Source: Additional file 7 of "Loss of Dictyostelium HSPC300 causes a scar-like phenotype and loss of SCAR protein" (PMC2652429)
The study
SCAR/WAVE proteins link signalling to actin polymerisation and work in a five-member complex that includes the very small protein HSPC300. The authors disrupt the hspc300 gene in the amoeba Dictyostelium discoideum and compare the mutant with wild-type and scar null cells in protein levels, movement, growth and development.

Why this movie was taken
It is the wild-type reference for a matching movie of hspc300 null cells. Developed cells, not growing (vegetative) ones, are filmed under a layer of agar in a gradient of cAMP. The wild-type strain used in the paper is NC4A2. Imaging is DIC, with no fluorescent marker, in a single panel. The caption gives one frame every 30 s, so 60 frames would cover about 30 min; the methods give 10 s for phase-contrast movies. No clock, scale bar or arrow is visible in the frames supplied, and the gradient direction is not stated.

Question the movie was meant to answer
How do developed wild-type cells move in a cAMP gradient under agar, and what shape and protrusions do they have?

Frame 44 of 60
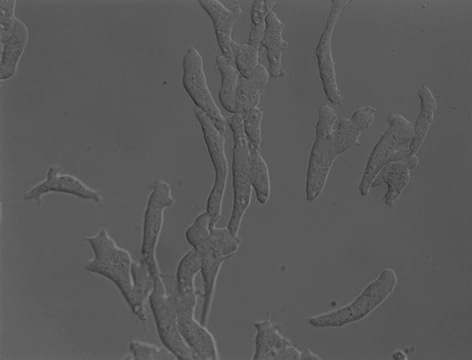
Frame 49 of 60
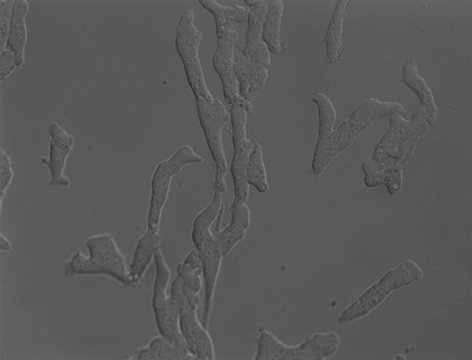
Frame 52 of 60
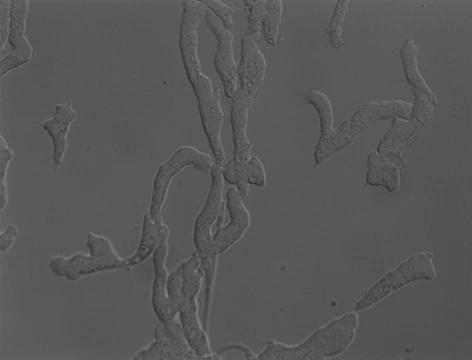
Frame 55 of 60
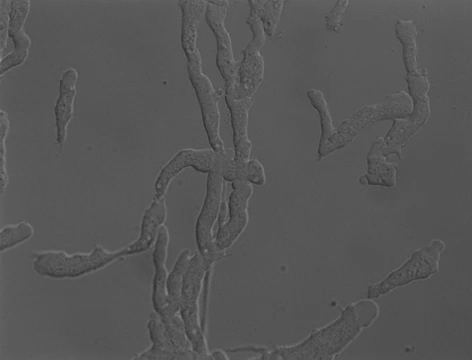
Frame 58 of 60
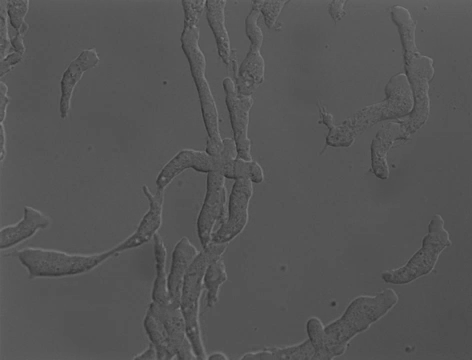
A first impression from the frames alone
A second front emerges across a neighbour's flank, spans the gap between two tails, then takes the other tail. Seen: a clear front with an almost straight upper edge and square corners appears beside a broad follower (41-44), spanning the gap between two retreating tails. Its growth then moves to the right-hand tail (46-49). The pair resembles one two-lobed cell until separate rears appear (58-60). Inference: a front that touches two possible leaders may have to choose between them, and here the two overlapping cells end with one leader each. Known: cells can follow tails through relayed cAMP and adhesion. Whether an occupied tail is less attractive to a second follower is not addressed by the background.

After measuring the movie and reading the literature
Two overlapping amoebae follow two separate tails
In a stream of crawling amoebae, what first looks like one cell growing two arms is most likely two overlapping cells, each moving up behind a different cell ahead, and nothing here shows that the second one avoided a tail because it was already taken.

The claim that matters most, that an occupied tail repels a second follower, cannot be tested here: it needs labelled cells and many meetings, and this movie gives two resolved ones. What can be said is more modest.

Developed Dictyostelium cells move in files, fronts behind tails. At frame 41 a clear front appears on the flank of a broad follower, fills the gap between two retreating tails at 42-44 and then follows the right tail to frame 50. This is real: drift is small and there is no splice.

In this one event the lobe is most likely a second cell. It grows from 340 px to 1259 px, a whole cell's area, while the first follower stays at 1129-1296 px. Two rears are separate from about 54-56. A mutant cell that really does make two fronts gives the contrast: the area of that pair stayed at 2979-3227 px, one rear persisted, and its free front rose and then shrank while the front along a neighbour's tail won. Against the two-cell reading, no edge is resolved between the lobes at 44-51, the outlines are by hand, and the second cell is not visible before frame 41.

The event repeats within the movie. At 16-24 another clear front with a level top fills the gap between two tails and takes the right one; here the edge between the two followers can be seen. A third gap-filling front at 55-60 is undecided when the movie ends, with three fronts present. So 2 of 2 resolved fronts went to the right tail, with another follower at the left. That fits sharing out of tails, but it fits position just as well: both went the same way, and at 41-42 the front already lay against the right tail.

The square shape is not specific. Blunt or flat-topped fronts occur on an isolated cell and on a mutant cell in the open, and the straightness measure could not separate flat from round fronts.

Neither other movie opened shows a two-tail meeting. The source paper's text from its results onward, and the figures viewed, do not discuss it. Tail following is known, as are cAMP production at the rear and competition between pseudopods. This is an ordinary streaming event that raises a fair question, not evidence for an answer.

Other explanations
1. One cell with two fronts that later split (about 12%). For: continuous texture at 44-51. Against: first follower keeps its area; in S8 the one-cell case keeps one rear, and its free front rises then shrinks (266 px at frame 14, 580 at 22, 167 at 32).
2. Occupied tails are less attractive (about 7%, an added cause). For: 2 of 2 resolved gap fronts took the right tail while another follower was at the left one. Against or confounding: both took the same side; at 41-42 the right tail was already touching; in the third case a front enters the gap and is undecided. Too few to test against random choice.
3. Straight edge from attachment to both tails (about 25%, compatible with the main account). For: seen at 18, 42-44 and 57-58 across gaps. Against: an isolated cell (40-41) and an S8 cell (16) have blunt or flat-topped fronts with no tails; the isolated edge was less straight by the tracker (rms 1.0-1.3 px, partly jumps), and a rounded front scored 0.19 px, so rms does not discriminate.
4. Image artefact (about 1%): no splice, little drift.

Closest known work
Nearest: PMC7213982 (passages opened), contact following locomotion in a non-chemotactic Dictyostelium mutant, which also states that tail following was described in wild-type streams. Same: fronts follow tails. Differs: two-cell collisions; no follower facing two tails in the passages read.
PMC5445419 (passages opened) and PMC9344532 (passages opened): adenylyl cyclase and its mRNA, or the contractile vacuole, at the rear, linked to head-to-tail streaming. Same: a reason for tails to attract. Differs: no choice between tails.
PMC12088397 (passages opened): pseudopods of one cell compete until one wins. Closer to the S8 cell than to this event.
PMC12757058 (search result only): protrusion competition in branched macrophages and endothelial cells.
Left as new: only the description of followers meeting two tails side by side. No paper on tail occupancy was found in 8 title-and-abstract searches.

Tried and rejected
Automatic segmentation merged touching wild-type cells, so outlines were drawn by hand. It worked for the S8 pair only to frame 22; from 24 it fragmented or merged with other cells and was not used. A kymograph for a boundary between lobes found none at 44-51. Tracing back to the hidden cell found a stalk but not its owner. The straightness measure does not separate flat from round fronts. The outline of 1407 px at frame 45 is cut at x=214 and not comparable. Searching for more two-tail meetings gave 3 gap-filling fronts, judged by eye and not blind. Statistics on occupancy were not attempted with 2 resolved cases.
Changed from the first version: the 16-24 event is now confirmed, and the S8 free front grows to frame 22 before shrinking.

